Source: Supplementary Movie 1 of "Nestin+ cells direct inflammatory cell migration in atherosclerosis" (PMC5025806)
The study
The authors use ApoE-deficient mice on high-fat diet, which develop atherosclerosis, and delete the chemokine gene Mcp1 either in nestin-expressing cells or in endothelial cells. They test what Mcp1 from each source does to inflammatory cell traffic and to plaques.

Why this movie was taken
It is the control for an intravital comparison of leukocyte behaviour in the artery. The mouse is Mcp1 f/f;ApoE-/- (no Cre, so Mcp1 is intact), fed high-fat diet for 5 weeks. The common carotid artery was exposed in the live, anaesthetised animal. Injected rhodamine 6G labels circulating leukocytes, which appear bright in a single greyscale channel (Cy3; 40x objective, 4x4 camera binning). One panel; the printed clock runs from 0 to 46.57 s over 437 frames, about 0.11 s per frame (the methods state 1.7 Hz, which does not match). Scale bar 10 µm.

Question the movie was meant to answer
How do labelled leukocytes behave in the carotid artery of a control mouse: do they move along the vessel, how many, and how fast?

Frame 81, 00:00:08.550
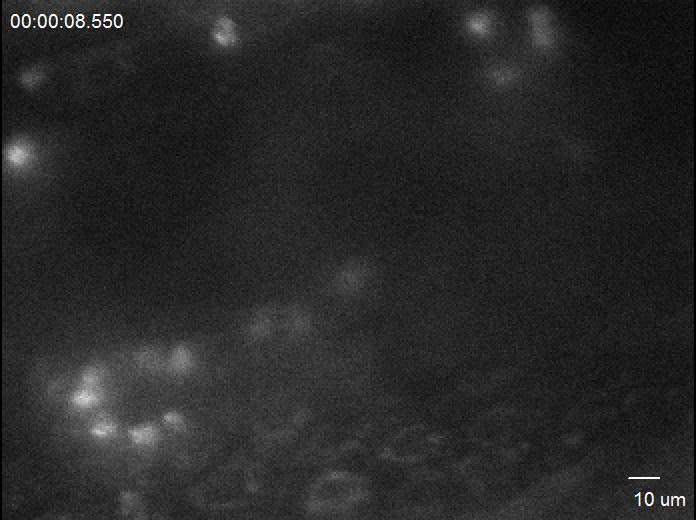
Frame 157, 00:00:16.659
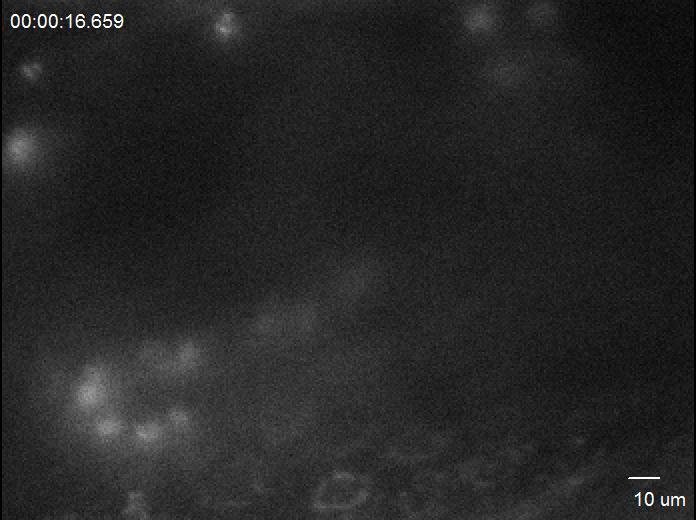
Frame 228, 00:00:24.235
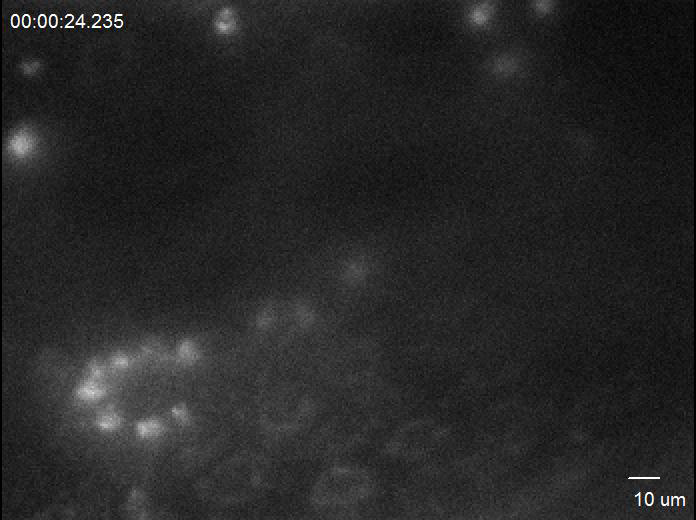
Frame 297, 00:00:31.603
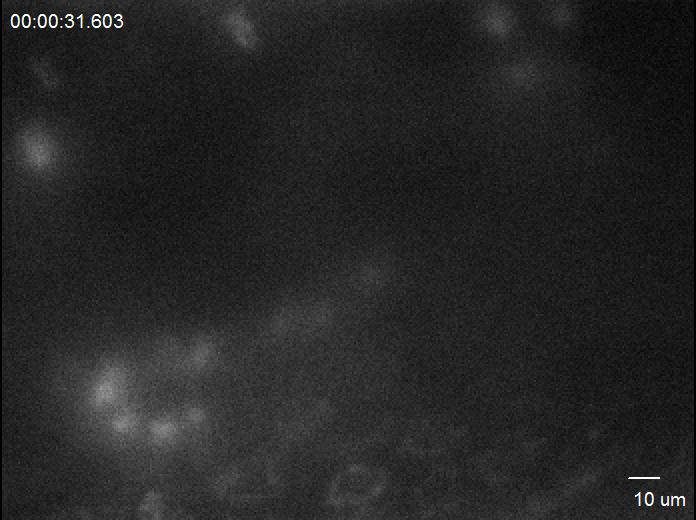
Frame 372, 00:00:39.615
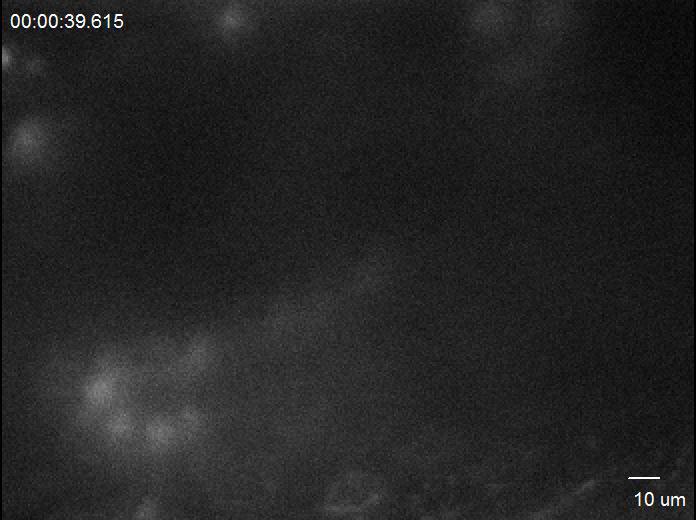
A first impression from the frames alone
Arrested and rolling pools do not visibly exchange. Seen: about fifteen cells hold their places from roughly 2.5 s to the end, while the notes count at least twenty movers and no established new arrest. No arrested cell is seen to detach. Inference: about 15 cells x 44 s gives 660 cell-seconds without a release. If the cells are independent, this puts mean residence above roughly 220 s (95% bound). The arrested cells may therefore be an older population, already activated, spread or partly through the endothelium, rather than rollers caught moments earlier. The genotype effect could then lie in the rare roller-to-arrest step, which a 46 s movie hardly samples.

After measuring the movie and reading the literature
Stuck cells stay put for 46 seconds
In one control artery all 17 bright fixed cells stayed in place for as long as they were filmed and none of about 25 passing cells was seen to stop for good, but the clip is too short to show that the two groups are separate, and in a mutant mouse's artery one rolling cell stopped for about 5 seconds and left again.

The observation holds within limits. The artery pulses through focus every 0.73 s, so each frame was registered to the pattern of fixed cells. Seventeen of 17 bright cells stay: 15 from frame 1 and two left-edge cells from about frame 24. No site falls below 57% of its median signal in any window, and 16 of 17 shift by no more than 1.7 um. About 25 cells pass, mostly at 6-40 um/s, and none takes a lasting new place in the frames and area tested.

How good is that zero? A spike-in shows that a medium-bright new arrest on open wall would be found in 24 of 24 cases from 2 s, and a dim one in 23 of 24 at 3 s. Beside fixed cells, a dim arrest would be found in only 12 of 24. One slow cell beside the lower cluster is still in view when the movie ends.

The claim of separate pools does not follow. Without a release, about 787 cell-seconds put mean residence above about 260 s if cells are independent, which is doubtful in a cluster. Such a pool needs at most about three new arrests in 46 s, and zero in 25 still allows up to about 12% conversion per passage (inference).

Movie 2, from a mouse lacking Mcp1 in nestin+ cells, shows that exchange can be seen in this preparation. One cell rolls in at frame 197, holds its place from about frame 225 to 270 and has left by frame 289. Two others slow but, against my first reading, never stop: one creeps at about 0.3 um/s while a fixed cell does not share the motion. So one complete cycle was followed, in another genotype and field; conversion in the control was not seen.

Whether fixed cells are older, spread or partly through the wall is untested. Five fixed cells measured have the apparent size of movers, and one mover is sharp together with the cluster. Neither gives age or type, and some could be labelled wall cells.

The source paper plots rolling number and velocity (Supplementary Fig. 6); Fig. 3 has no intravital data. I found no adherent-cell count. Firm adhesion lasting at least 20 s in ApoE-/- carotid is already a standard measure. I score this as ordinary firm adhesion. The difference of 17 always-held cells against one clear one between the two fields is worth counting in the authors' other fields, but shows nothing about Mcp1 by itself.

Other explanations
1) Fixed cells, or some of them, are an older, activated or partly transmigrated population (about 40%; compatible with the above). For: no displacement, clustering. Against, weakly: 5 of 5 fixed cells measured are 4.8-6.3 um wide, most movers 4-8 um, and 1 mover is sharp in the same frame as the cluster. Not tested: needs markers or depth.
2) Some fixed cells are labelled wall cells, not blood leukocytes (about 15%). For: rhodamine also shows the endothelium, no marker. Against: same size and sharpness evidence as above.
3) Tracking or focus artefact makes them look fixed (below 3%): 17 of 17 sites keep at least 57% of signal in every window.
4) New arrests missed: below 5% for a bright or medium cell held 3 s on open wall; about even odds for a dim one beside the cluster; stops under 1-2 s often missed.
5) Genotype effect in the roller-to-arrest step: cannot tell, one field per genotype.

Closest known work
Nearest: PMC3264598 (passages opened). Intravital imaging of the common carotid in ApoE-/- mice counts rolling, transiently adherent and firmly adherent leukocytes, firm meaning no movement or detachment in 20 s. Same: fixed, brief and moving classes in this artery. Left as new here: only a lower bound on residence from one field, and one traced stop and release in a mutant.
PMC5025806 (source, passages opened): same movie, rolling only.
PMC4293794 (opened): 5-s clips of rolling and adhering cells in TNF-treated carotid; no residence.
PMC3654224 (opened): review; arrest is strengthened within minutes; not arterial imaging.
PMC11889166 (opened): nothing relevant in the passages read.

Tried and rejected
My first reading of Movie 2 cells A and B as near-arrests at the noise level failed the check against a fixed cell. 60-px registration failed for frames 1-22. Heavy computations in checks gave no output; a check stopped on an indexing error and was rerun as a check. A low-threshold tracker mostly linked fixed-cell residue. The rise at (570,200) in Movie 2 was rejected: edge of a drifting field. Gains at existing sites in frames 389-437 of the main movie follow a focus change. Lower thresholds for always-occupied sites (12 or 16) pick up endothelial texture in both movies.

